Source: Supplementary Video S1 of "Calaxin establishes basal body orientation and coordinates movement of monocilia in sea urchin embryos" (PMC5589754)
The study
The authors use embryos of the Japanese sea urchin Hemicentrotus pulcherrimus, whose outer cells each carry a single motile cilium, to study how ciliary beating is coordinated across the embryo. They follow swimming, ciliary beating and the orientation of the ciliary base during development, and test the role of calaxin, a calcium sensor associated with outer arm dynein.

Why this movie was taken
It is part of the basic description of normal development, before any knockdown. It shows embryos just after hatching, 14 h after fertilisation (culture at 15 °C); a companion movie shows embryos at 24 h. No treatment is mentioned. Single-panel dark-field view of many whole embryos, with no fluorescent marker; colours are not stated to report anything. According to the methods, swimming was filmed in seawater in BSA-coated plastic dishes at 25 °C, with a binocular microscope and digital camera. Plays at real time; 196 frames, frame interval not given. No clock or scale bar is visible in the supplied frames.

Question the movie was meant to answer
How, if at all, do embryos move at this stage?

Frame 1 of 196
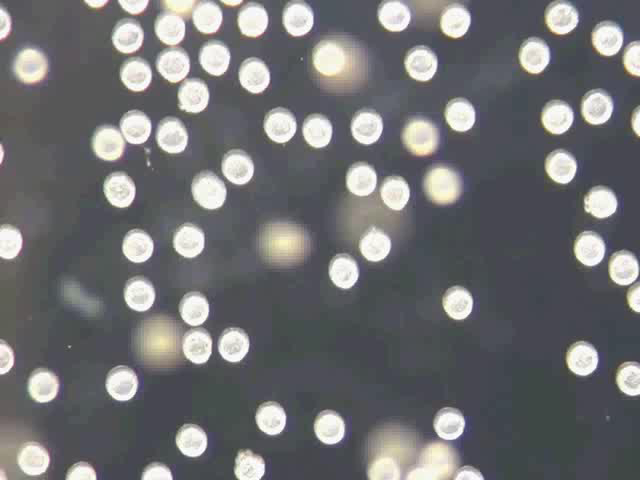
These are hatched sea urchin blastulae, each a hollow ball one cell layer thick, whose outer cells each carry a single motile cilium. In such cilia generally, dynein arms slide the microtubule doublets of the axoneme against each other, and ATP hydrolysis powers the bending. Outer arm dynein largely sets beat frequency, while calaxin, studied mostly in ascidian sperm, binds it in response to calcium and makes the bending more asymmetric [PMC4415241]. One beating cilium only pushes water locally. To propel the whole embryo along a steady path, hundreds of cilia must beat in compatible directions, which depends on how each basal body is oriented in its cell and probably also on flow coupling between neighbours. The movie asks how far that coordination has come just after hatching, when the embryo has lost the envelope that confined it: it could rest, spin in place, tumble or swim forward.

At this moment the embryos are nearly spherical and similar in size, with no surrounding envelope discernible, consistent with hatching. Most share one focal plane, probably near the dish floor, while several blurred ones lie at other depths and may be swimming in the water column. A few have ragged surfaces, perhaps adhering material or shed cells. Cilia are not resolved, and a single frame cannot show movement, so beating must be inferred from how the embryos turn or travel.

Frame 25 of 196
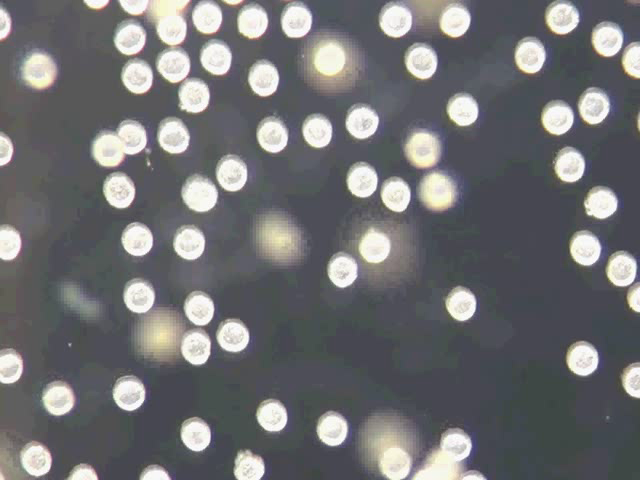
The embryos are moving, but slowly and each on its own course, and many turn as they go. Over this interval, probably about a second at ordinary video rates, the fastest travel a little over half a body diameter, while others hold their position. Displacement builds up steadily, and embryos head in different directions: two at the lower left move the same way, while others elsewhere go the opposite way or sideways. A single current in the dish would carry everything together, so the embryos' own cilia are probably driving this, although neighbours' flows could nudge some of them.

Beating has therefore probably begun, but most embryos get little net thrust. Either few cilia beat effectively, or their strokes point in different directions and largely cancel. Surface texture rotating within the outline shows that over 40% of the in-focus embryos turn by at least 10° in the plane of view, the fastest by about 45°, some clockwise and some anticlockwise. Unbalanced strokes thus probably give torque as well as thrust. About a third show no turning; those that also stay put could be inactive, adherent or held by cancelling strokes. One ragged embryo at the lower edge is motionless, but another near the right edge turns by about 10° without travelling.

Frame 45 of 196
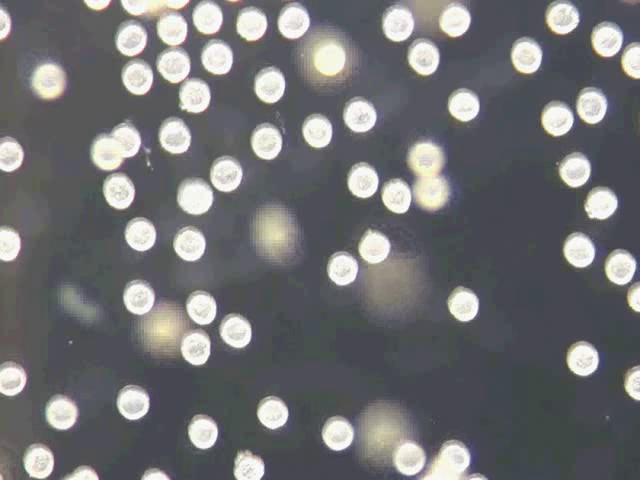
Cilia-driven movement stays slow and poorly aligned across the population, with no sign yet of fast, directed swimming. Most in-focus embryos creep less than half a body diameter, and several barely shift. The clearest mover is a strongly defocused embryo that slides out from behind a stationary one by a little over a body diameter. Its blur shows that it lies well away from the focal plane, probably clear of the dish floor, where wall drag is weaker, although other defocused embryos hardly move, so height alone does not explain the difference.

Headings still differ between neighbours: two adjacent embryos in the upper centre drift to opposite sides, and two defocused ones converge until their outlines meet. Those in the lower left mostly go the same way, so a local flow may contribute there. The embryos that move do so without bursts, as expected for weak net thrust at low Reynolds number. In-plane turning also continues: the ragged embryo near the right edge stays put while its rough patch shifts by another 10° or so around the outline, in the same sense as before. Whether few cilia beat or many beat in conflicting directions remains undetermined.

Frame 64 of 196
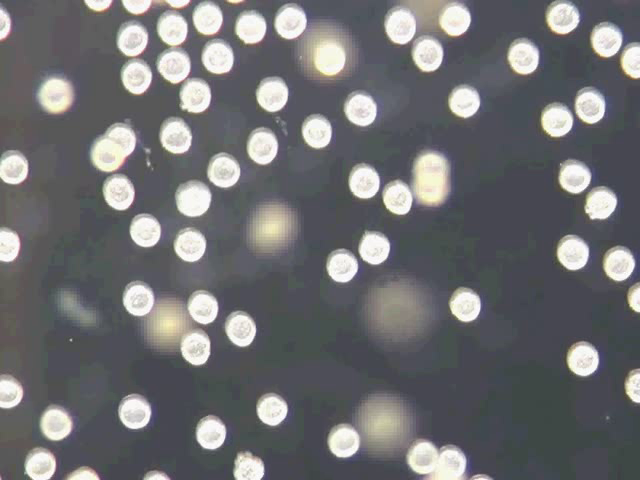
The embryos still creep at steady speeds on largely independent courses, but many courses bend as the embryo turns, so weak propulsion fixed to the embryo's own body is the best explanation. One near the left edge has moved about half a body diameter without stopping while its heading swings gradually, and one in the lower left swings by about 40°. Where a mover's surface texture can be followed, the body usually rotates in the same sense as the path bends. Each moving embryo thus seems to have a small but lasting imbalance of both thrust and torque, since randomly fluctuating strokes would make it wander. The deeply defocused embryo keeps its heading and now lies clear of its stationary neighbour.

The two converging embryos now overlap by nearly half a diameter. Solid spheres cannot interpenetrate, so they must be at different depths, with one sliding over the other.

Neighbours in the lower left now take clearly different headings, which weakens the idea of one local flow carrying that group. Several embryos stay in place. The ragged one at the lower edge shows no turning, whereas the one near the right edge keeps turning slowly on the spot, with its rough patch as the landmark.

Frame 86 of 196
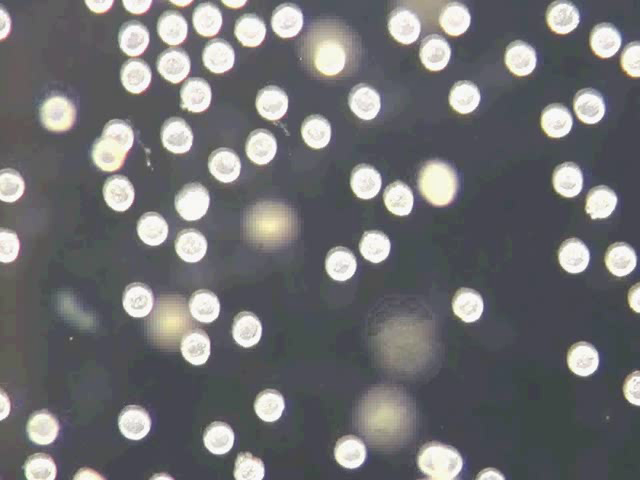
The moving embryos keep their slow pace, but many headings bend by a further 20–60°, so in each the weak imbalance of thrust and torque persists, still with no shift to fast swimming. The deeply defocused embryo, which keeps a nearly straight course, covers another body diameter, and a slightly defocused one near the left edge a little over half. Two embryos at that edge move in parallel, yet one just beyond them stays put and others in the field head elsewhere, so a shared flow cannot explain all the motion.

The converging pair is now almost perfectly superimposed, confirming that one is passing over the other at a different depth. A second pair at the lower edge has begun to overlap too, probably in the same way.

Stationary embryos fall into two kinds. One in the upper left keeps a small surface bump on the same side throughout, and its texture does not rotate. If the bump belongs to it, this embryo is not turning in the plane of view, which favours inactive cilia, mutually cancelling strokes or adhesion. The ragged one near the right edge, by contrast, goes on turning slowly without travelling, so its cilia probably generate torque with little net thrust.

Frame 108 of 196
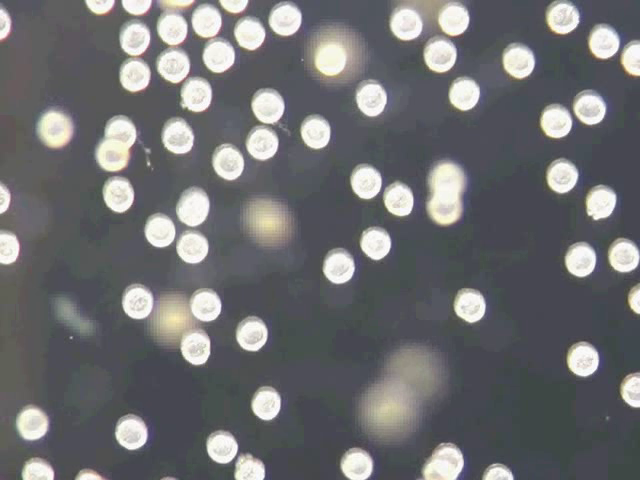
The embryos continue to glide under weak ciliary thrust, each on its own, often curving, course. The near-superimposed pair now separates steadily, until the centres lie almost a body diameter apart. This confirms that they crossed at different depths and did not collide or stick, and any flow coupling between them was too weak to stop them parting here. The deeply defocused embryo keeps its heading for about another body diameter and now overlaps a second defocused one.

Toward the right edge, two embryos a few diameters apart creep in opposite directions, which argues against a shared current. The ragged one between them stays put but turns by about another 10°, and its rough patch has now swung about 45° from its first position. Slow spinning on the spot is therefore well supported for this embryo. Near the centre, a stationary embryo's bump, at first on its top, slides toward one side and sinks out of the outline, as turning or rolling would make it do. The bump-bearing embryo in the upper left still does not turn, so its cilia may be inactive or largely cancelling, or it may be held to the dish. No embryo has yet shown fast swimming.

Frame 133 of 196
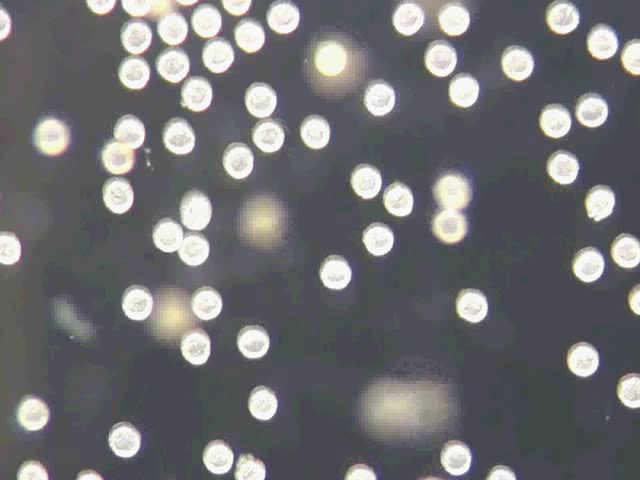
The embryos keep gliding slowly on their own courses, so ciliary thrust is still weak and persistent, with no burst of fast swimming. Two adjacent embryos in the upper centre part sideways by less than a quarter diameter each, and another creeps until it touches a neighbour that barely moves. The deeply defocused traveller moves about one more diameter alongside a second embryo that hardly shifts.

The pair that had crossed now separates much more slowly. Both embryos move about half a diameter in the same direction and come into sharper focus. They are therefore changing depth as well, either by swimming or by sinking passively, since embryos are generally denser than seawater. Their shared course means local flow or hydrodynamic coupling may contribute here.

The lower-edge pair also separates, as expected if they were at different depths. About 40% of the in-focus embryos turn by 10° or more in the plane of view, including several that scarcely travel. The ragged one near the right edge turns by about 9° on the spot, whereas the bump-bearing one in the upper left keeps its orientation. Torque thus varies between embryos in the same water, as thrust does.

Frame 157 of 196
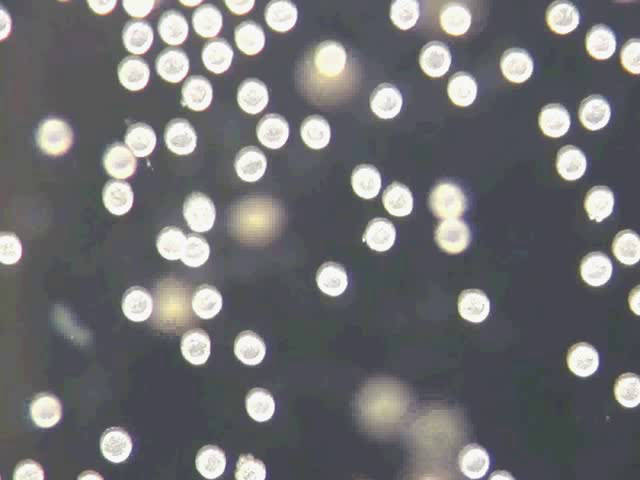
The embryos still get only weak, persistent thrust from their cilia and glide on individual courses. The fastest in-focus embryos cover about half a diameter or less. Near the lower edge, one heads right while another two move left, which again argues against a single current. Of the two overlapping defocused embryos, one moves off by nearly a diameter and the other hardly shifts.

Turning continues too. Surface texture rotates by 10° or more in about a third of the in-focus embryos, and the ragged one near the right edge turns a little further on the spot. A slow embryo near the centre comes to show a small knob at its side. This may be its earlier bump rolling back into view, or a second one, as unbalanced strokes generate torque as well as thrust. A travelling embryo in the upper left begins to uncover a projection, and another glides over fine strands that lay beside it; both are probably debris and say nothing about rotation. The bump-bearing embryo in the upper left still shows no turning.

The crossed pair has almost stopped separating and drifts together by about a third of a diameter, so flow coupling, contact or a shared local flow remain possible.

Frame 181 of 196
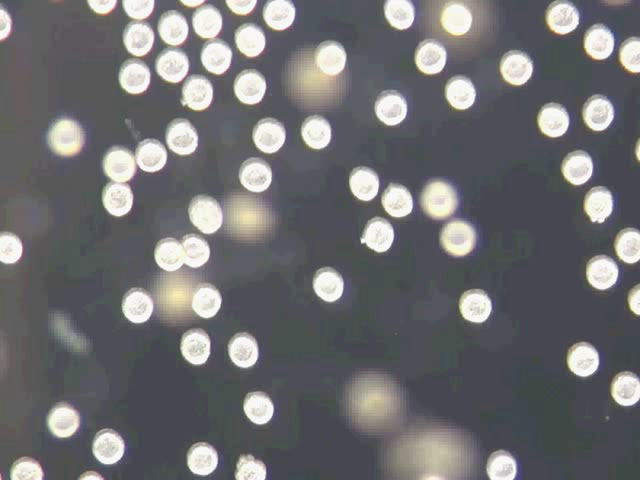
Weak but persistent thrust still carries the embryos on separate courses, with no shift to fast swimming. The quickest near the dish floor, at the lower edge, covers almost a diameter, while two others there creep the opposite way. Most of the upper cluster hardly moves, so effective thrust varies widely among embryos in the same water.

The slightly defocused crossed pair parts again, and a clear gap opens as the two move to opposite sides. Their earlier shared drift was therefore not lasting attachment, and any flow coupling was weak or brief.

The travelling embryo in the upper left glides over half a diameter away from its apparent projection, which stays put, while a second fragment disappears beneath its outline, as expected for debris in the dish. In-plane turning goes on in about a third of the in-focus embryos, the quickest by about 40–50° over this interval. The ragged one near the right edge has by now turned through more than 60° since the start. The slow embryo near the centre keeps its knob at the side, and the bump-bearing one in the upper left does not turn. The embryos thus combine weak translation with slow rotation, in proportions that differ from one to the next.

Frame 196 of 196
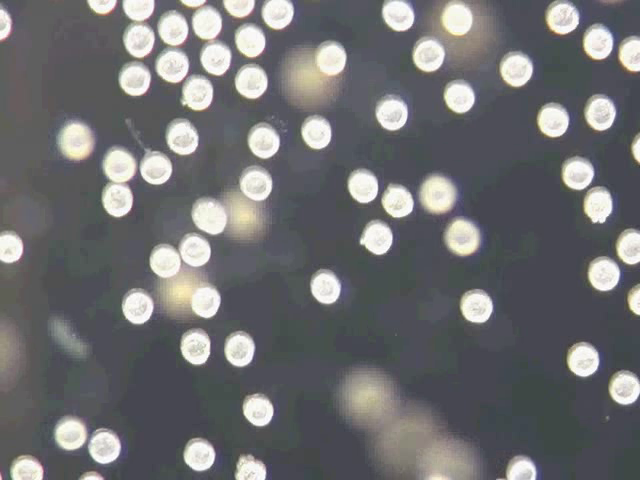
The embryos end the movie as they began it, carried slowly by weak ciliary thrust on separate courses. The fastest, at the lower edge, covers just over half a diameter, while two in the lower left draw together and much of the upper cluster barely moves. An overlapping pair left of centre slides apart, and a deeply defocused blur resolves into two embryos, so traffic at different depths continues.

The upper-left traveller leaves a lengthening strand whose far end stays fixed, and another embryo exposes specks as it moves away. Both are probably debris being uncovered, although the strand could be sticky material drawn out behind the embryo.

At this stage, then, embryos translate slowly and unevenly, and many also turn in place or along curved paths. The ragged embryo near the right edge has turned by roughly 70° without travelling, while the bump-bearing one in the upper left has not turned. Motile cilia with poorly aligned strokes, perhaps because their basal bodies are not yet uniformly oriented, would explain small leftovers of both thrust and torque. Weak or sparse beating would too, and separating them requires imaging the cilia themselves.

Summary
Each blastula is a ball of cells bearing single motile cilia. Dynein-driven bending pushes water locally, and the embryo moves according to the summed thrust and torque. Frames are untimed; the movie probably lasts 6–8 s.

From frame 1 onward, many in-focus embryos creep on separate courses, covering at most about a diameter between notes, while others stay put. Their differing directions argue against one common current, although local flows remain possible. One strongly defocused embryo travels nearly straight for about seven diameters by frame 157, well ahead of the others. Overlapping embryos pass at different depths and separate.

The whole sequence adds rotation to this picture. Of 56 embryos followed, about 26 turn by more than 45° in the plane of view, some clockwise and some anticlockwise, and about 17 turn by less than 10°. Many paths arc or nearly close into loops, usually in the same sense as the body turns (16 of 19 clear movers). Thrust therefore seems roughly fixed to the embryo's body, and its heading swings as torque turns it.

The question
Largely answered. Just after hatching, embryos creep and slowly rotate with little net progress (frames 1, 45, 108, 157 and 196). Several turn almost in place, such as a ragged one near the right edge whose rough patch swings by about 70°. Others neither travel nor turn, including a ragged one at the lower edge. Only one, defocused, travels far on a nearly straight course. The authors' companion movie at 24 h differs sharply: embryos there typically cover about 1.3 body diameters in 24 frames, against about 0.1 here, assuming equal frame rates. Their phase-contrast movie of one embryo at 14 h shows cilia that do beat, out of step and bending toward different sides. This favours misaligned strokes over inactivity, at least in that embryo. In the motionless ones here, arrest remains possible, as spontaneous ciliary arrest is known in early sea urchin embryos [PMC4415241]; so does adhesion.

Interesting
1. Several embryos follow curved or looping paths while their bodies turn in the same sense. A body-fixed thrust combined with a steady torque would do this, with the sense depending perhaps on which pole faces the floor. I am fairly sure of the curves and turning, less of the cause. Three-dimensional tracking with a vitally marked pole would test it.

2. The strongly defocused embryo outpaces those in focus. Wall drag or weak adhesion may hold back floor-level embryos, or flow may carry it. Confidence is low with one clear example, since other defocused embryos move little. Tracking at known heights alongside passive beads and immobilised embryos would separate these.

3. Apparently similar embryos range from motionless, through turning in place, to travelling. They may differ in ciliation, basal body alignment or adhesion. The variation is clear, its cause unknown. High-speed imaging of cilia, then basal body staining of the same tracked embryos, would test this; gently lifting stationary ones would test adhesion.

